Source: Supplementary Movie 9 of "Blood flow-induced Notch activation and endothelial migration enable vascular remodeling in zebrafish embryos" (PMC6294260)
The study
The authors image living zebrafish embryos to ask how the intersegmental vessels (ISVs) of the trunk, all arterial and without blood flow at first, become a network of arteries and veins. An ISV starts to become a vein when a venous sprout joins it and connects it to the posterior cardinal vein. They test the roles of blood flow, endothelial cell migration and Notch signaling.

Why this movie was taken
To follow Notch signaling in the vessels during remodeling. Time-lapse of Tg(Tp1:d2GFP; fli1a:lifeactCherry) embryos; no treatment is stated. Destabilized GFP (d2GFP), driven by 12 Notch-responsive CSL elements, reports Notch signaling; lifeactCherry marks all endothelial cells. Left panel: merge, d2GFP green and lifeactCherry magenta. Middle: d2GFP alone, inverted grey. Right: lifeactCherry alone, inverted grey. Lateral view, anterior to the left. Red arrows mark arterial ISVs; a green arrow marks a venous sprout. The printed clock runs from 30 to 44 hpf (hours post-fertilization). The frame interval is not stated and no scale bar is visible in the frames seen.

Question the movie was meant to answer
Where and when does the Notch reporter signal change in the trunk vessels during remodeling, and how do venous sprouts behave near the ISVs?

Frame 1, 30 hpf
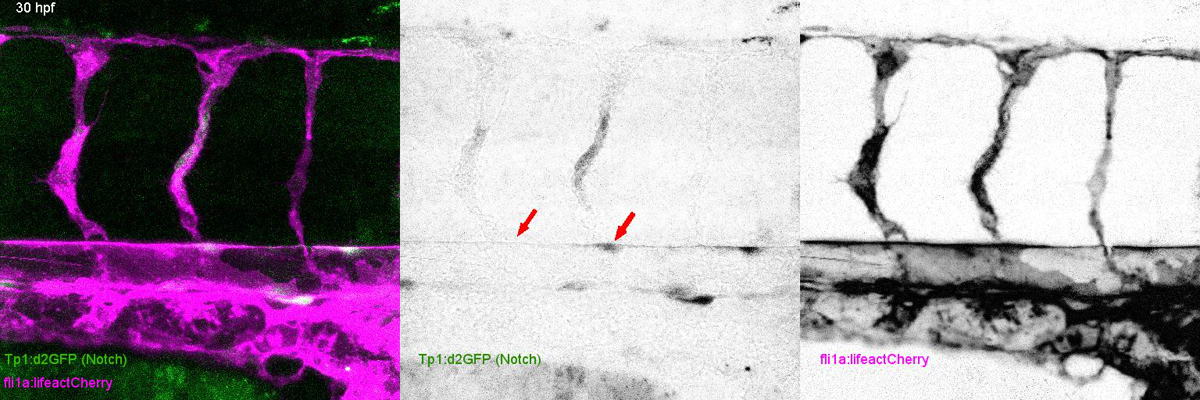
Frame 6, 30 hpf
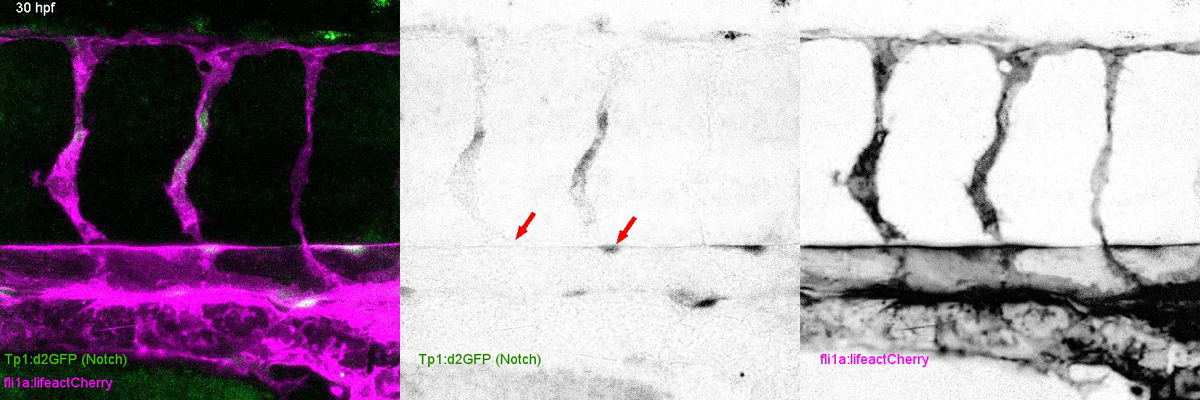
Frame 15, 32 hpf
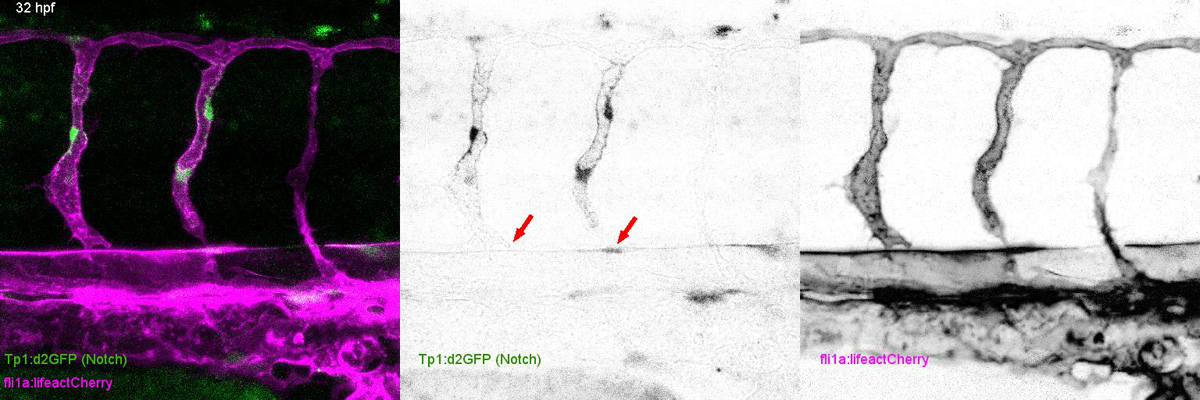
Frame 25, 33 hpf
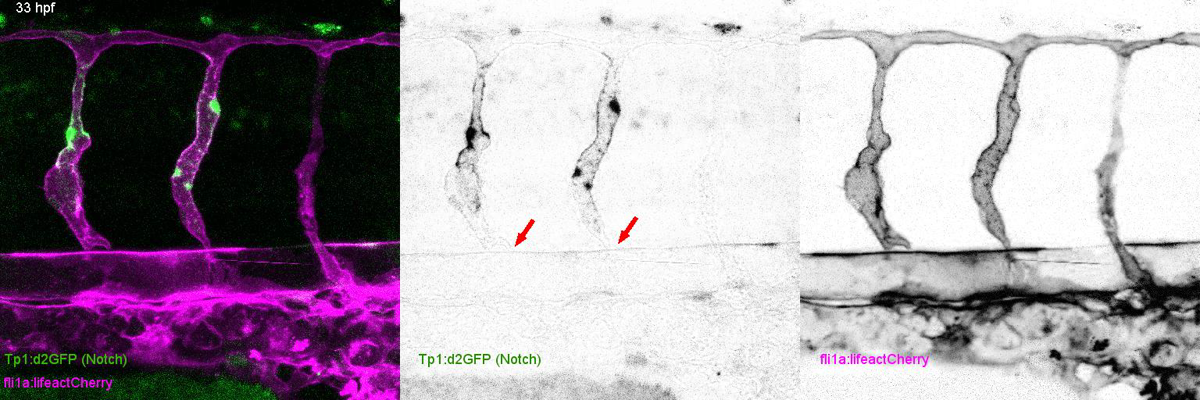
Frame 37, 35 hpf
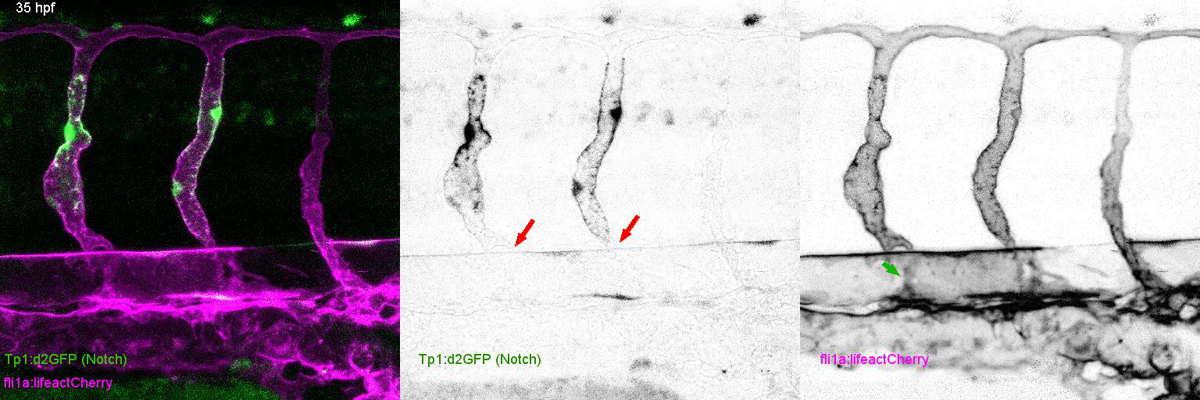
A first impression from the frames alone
Notch differences between ISVs exist before visible tube opening, and the later rise occurs only in the ISVs that inflate. Seen: in the first frame the middle ISV has clear Tp1 signal, the anterior one is weak and the posterior one nearly empty, although lifeactCherry shows endothelium in all three. Between about frames 11 and 15 both arterial ISVs become even tubes, and the anterior one's Tp1 then rises strongly. The posterior ISV neither inflates then nor gains signal. Inference: there may be two layers, an early flow-independent bias followed by reinforcement once the vessel is pressurised or perfused. A destabilized reporter still lags, so early signal could be left from sprouting. The posterior ISV already had a strand toward the vein, so prior venous contact could also explain its low start.

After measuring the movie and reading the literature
Early Notch differences between vessels, already published
Neighbouring vessels in a fish embryo already differ in Notch activity before they visibly open, and later only those that stay arteries gain signal (5 of 5 arteries, 0 of 3 future veins in three movies), which the source paper already reports.

The trunk intersegmental vessels (ISVs) start as arterial sprouts; about half become veins. The first reader saw that the three ISVs of this movie differ in Notch reporter before they open and that only those that inflate later gain signal, and proposed an early bias followed by reinforcement.

What cannot be tested comes first. These files have no flow marker, no stopped heart and no imaging before 30 hpf, and the posterior ISV already has a strand to the vein when the movie starts. Cause is therefore inferred, not shown.

The early difference is real: 21.6, 5.8 and about zero units for middle, anterior and posterior in frame 1, against a null below zero. It lies in the upper and middle parts of the vessels, hardly in the ventral part. The opening is abrupt, at frames 13-15, in the two arterial ISVs only.

The claimed timing fails. In 2 of 2 arterial ISVs the signal was already rising before opening (1.26 and 1.10 units per frame), while the posterior stayed flat. Afterwards the anterior slope roughly doubles; the middle one does not. I first read a 4 h delay in the middle ISV, but splitting it into bands shows the delay only in one segment; its ventral part rises soon after opening, and neural cells cover the dorsal part late. The posterior ISV later becomes a tube as a vein with almost no Tp1, so a lumen is not sufficient.

Across Movies 9-11, Tp1 rises in 5 of 5 arterial and 0 of 3 venous ISVs. The dimmest early ISV becomes the vein in 2 of 3 movies; in Movie 11 the brightest does, and fades. Movie 11 also counts against lasting reinforcement, since its arterial signal falls late, partly through rising neural background.

The source paper says this: early d2GFP varies before flow, does not seem to correlate with fate, rises with flow in arterial ISVs only, and fades in veins. Figure 5a is this movie, with all three ISVs marked as without flow at 30 hpf; Figure 5c is the counter-example. The two-layer idea is the thesis of Geudens et al. 2019, which reports that stopping flow leaves the fraction of Notch-active ISVs unchanged. A 2017 paper supports flow-dependent Notch activation in trunk arteries.

What is left is a climb before visible opening in two vessels of one embryo, in display-scaled projections. It is a small lead, and I score it low.

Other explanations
1) Prior venous contact sets the posterior ISV's low start. For: strand to the vein at frames 1-6. Against: Movie 11's middle ISV is bright at frame 1 although it appears joined below the aorta; but it then decays, so contact may act with delay. About 45% as a contributor.
2) Carry-over of sprouting-stage reporter. For: Movie 11 middle ISV falls from 35.4 to 13.9 over frames 1-15. Against: both arterial ISVs of Movie 9 rise before opening. About 25% for Movie 9.
3) Flow-independent Notch pre-pattern setting fate. For: in Geudens 2019, 86.4% of tp1-positive future arteries are positive before sprout connection. Against: Movie 11, and the source paper's statement of no apparent correlation. About 40% as a contributor.
4) Flow starting before the lumen is visible in these projections, which would explain the early rise. Neither excluded nor tested. About 25%.
5) Focus, display or neural overlay artefact. Overlay does affect the dorsal band late; it does not explain the frame 1 ranking (below 5%).

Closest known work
Nearest: PMC6294260 (source, opened): same early variation and same post-flow artery-only rise; differs from the reader in finding no apparent link between early level and fate. PMC6737902 (Geudens 2019, opened): states the reader's two-layer idea (Notch pre-pattern, then flow-mediated fine-tuning), with tp1:kaede photoconversion against protein lag and with tricaine; differs in that flow inhibition did not change the tp1-positive fraction. PMC5289940 (opened): flow- and cilia-dependent Notch activation in trunk arteries after an early pre-flow Notch phase. PMC8205915 (opened): cites the pre-pattern. Left as new: only the quantified pre-opening climb in two vessels of one embryo.

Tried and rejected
A mask reaching the aorta gave false posterior signal, replaced in a check. The core/rim ratio was unstable on thin vessels. The 'gapctl' box in a check held neural cells or tiny noise masks; replaced by the shifted mask. A whole-vessel '4 h lag' of the middle ISV was withdrawn after the band test: present only in the clean middle band, absent ventrally. A lag in Movie 11's anterior ISV was also dropped as a claim: the signal breaks upward near frame 23, but tube opening there was judged only by eye at frames 13-21. Early Tp1 as a rule for fate rejected (2 of 3 movies). Refocus as the cause of the frame 13-15 change considered unlikely.

